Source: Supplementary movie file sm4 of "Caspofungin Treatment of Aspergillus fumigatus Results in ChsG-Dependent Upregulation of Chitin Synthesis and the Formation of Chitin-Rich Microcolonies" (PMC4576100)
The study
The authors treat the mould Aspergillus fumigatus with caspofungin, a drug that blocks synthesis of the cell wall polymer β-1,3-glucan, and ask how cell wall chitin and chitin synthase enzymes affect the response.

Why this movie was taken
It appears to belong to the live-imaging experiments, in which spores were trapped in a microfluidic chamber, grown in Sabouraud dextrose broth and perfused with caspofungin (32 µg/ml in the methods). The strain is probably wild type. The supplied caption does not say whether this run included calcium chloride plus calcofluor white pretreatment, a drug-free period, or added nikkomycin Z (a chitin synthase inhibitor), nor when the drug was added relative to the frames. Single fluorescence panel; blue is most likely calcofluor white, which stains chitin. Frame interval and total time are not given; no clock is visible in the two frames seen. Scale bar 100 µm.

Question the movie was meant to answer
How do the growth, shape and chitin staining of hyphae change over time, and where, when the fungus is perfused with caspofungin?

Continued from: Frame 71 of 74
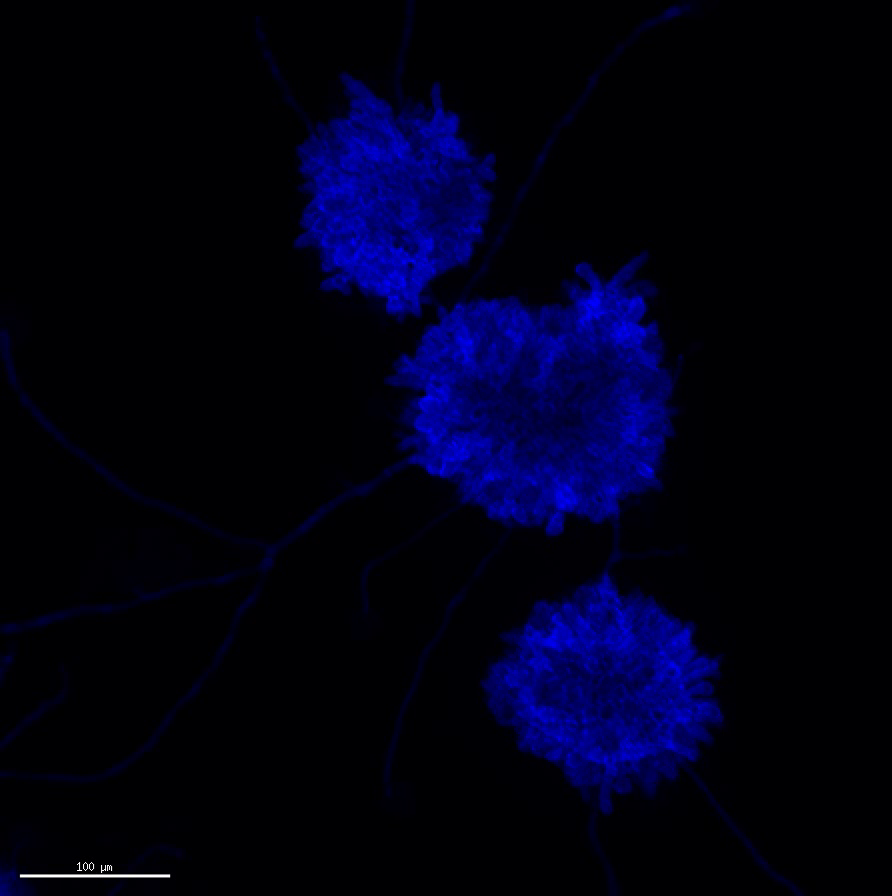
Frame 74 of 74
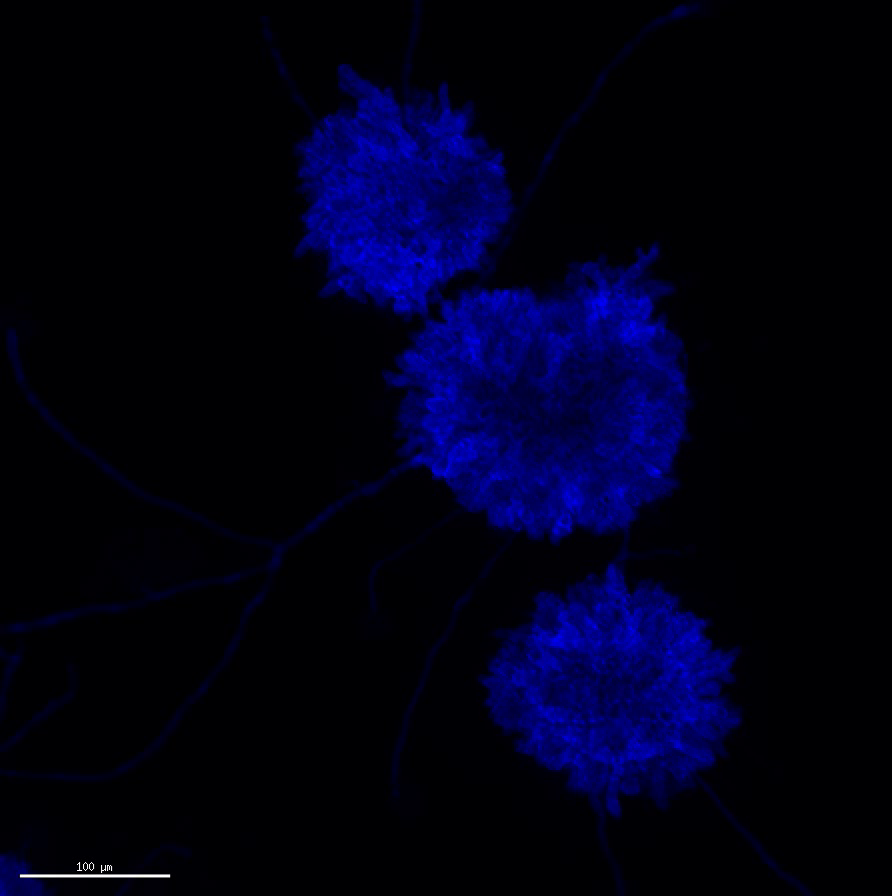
The surviving compartments keep expanding as dense fronts to the end, still by multiplying short apices. The old hyphae shift about 5 µm together with the mycelium; relative to them, the three cluster margins advance about 3 to 7 µm in three frames, much the same rate as before, and area gain stays at its highest. The lower rosette grows on both left and right, and the gap between the upper and axis clusters narrows. The growth at the corner of the field enlarges too.

The recovered polarity does not last: the remaining slender branch at the knobbly lateral's end slows to about 5 µm over three frames and from about frame 73 becomes knobbly and forks at its tip, while the one that had already stopped buds small lobes. The blunt branch on the axis mass's lower margin also stalls and its neighbours catch up. Apices therefore still seem to lose focus and branch, probably because their wall remains abnormal.

Strong calcofluor staining is consistent with chitin supporting survival, but cannot prove it. The original long apices remain arrested, so biomass recovers through a few compartments without exploratory growth.

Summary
*Aspergillus fumigatus* hyphae lengthen at their tips, where enzymes build a wall of β-1,3-glucan and chitin strong enough to hold turgor. The movie gives no clock, so times are frame numbers. Apices gain roughly 60 to 100 µm in frames 1 to 3, and most in view stop by about frames 4 to 5. Haze at several stalled tips matches granular clouds in the transmitted-light movie of the same field (sm3, frames 3 to 6), so these tips rupture. Caspofungin arrival is the probable cause, although the drug schedule is unknown. The original long apices never visibly resume.

From about frames 8 to 12, a few compartments far behind those tips regrow, and the knobbly lateral resumes by about frame 13 after its tip had burst. They widen and branch together, becoming short, thick, strongly calcofluor-stained lobes. The central axis joins from about frame 20, grows densely from about 30, and its clusters fuse by frame 55. Single lobes still burst around frames 34 to 51, yet their neighbours take over. Some marginal tips become narrower in frames 60 to 71, but the leading ones stall, slow or fork by frame 74. The colony ends as three compact masses about 140 to 200 µm across, still expanding on mostly inert old hyphae, with another growth entering at a corner from about frame 68. Plugged septa probably protected the survivors, as known in this species (PMC11069582), but no plug is visible.

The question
Partly answered. Growth changes from fast extension at distal apices (frames 1 to 3), through arrest and rupture (frames 3 to 6), to slow regrowth from a few subapical compartments and one young lateral (frames 8 to 15). Shape changes from slender hyphae to swollen, budding segments, then hyperbranched clusters (frames 15 to 74). Calcofluor staining rises strongly in the regrowth while the old hyphae stay faint (frames 15, 35, 65, 74), consistent with compensatory chitin. Stacked lobes and easier dye entry could also raise the signal. Without the drug schedule, a time axis or an untreated or nikkomycin Z comparison, the movie cannot show drug dependence, separate tolerance from drug removal, or prove that chitin enables survival. A separate labelled run of the study (sm1) shows similar tip rupture and blunt, compact regrowth during 32 µg/ml caspofungin, which supports the reading.

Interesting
1. Survival is patchy: three main sites regrow, and a fourth appears late at the field corner, while long stretches stay inert. Compartments may differ in septal sealing or wall reserves. I am confident of the pattern, unsure of the cause. Test: image a labelled Woronin body protein and a viability dye, and compare mutants lacking Woronin bodies.

2. Clusters grow while losing tips: lobes burst at cluster margins (frames 34 to 51), and of two late slender branches one stops by frame 68 and the other slows and forks by frame 74. Rupture and loss of the secretion centre may both drive hyperbranching. Confident that lobes rupture, unsure how much branching it explains. Test: score each tip as burst, stalled or forked while following tagged glucan synthase, chitin synthases and polarity proteins through a known drug schedule.

3. Chitin signal and growth separate late: newly covered area stains as strongly as older lobes until frame 55, then about 10 to 15% less (frames 55 to 71), and the centres of the axis mass and lower rosette are dim. Chitin may accumulate after extension, or glucan synthesis may be recovering, but depth and dye access could explain it. Low confidence. Test: confocal stacks with wheat germ agglutinin and a β-1,3-glucan antibody on thin sections.

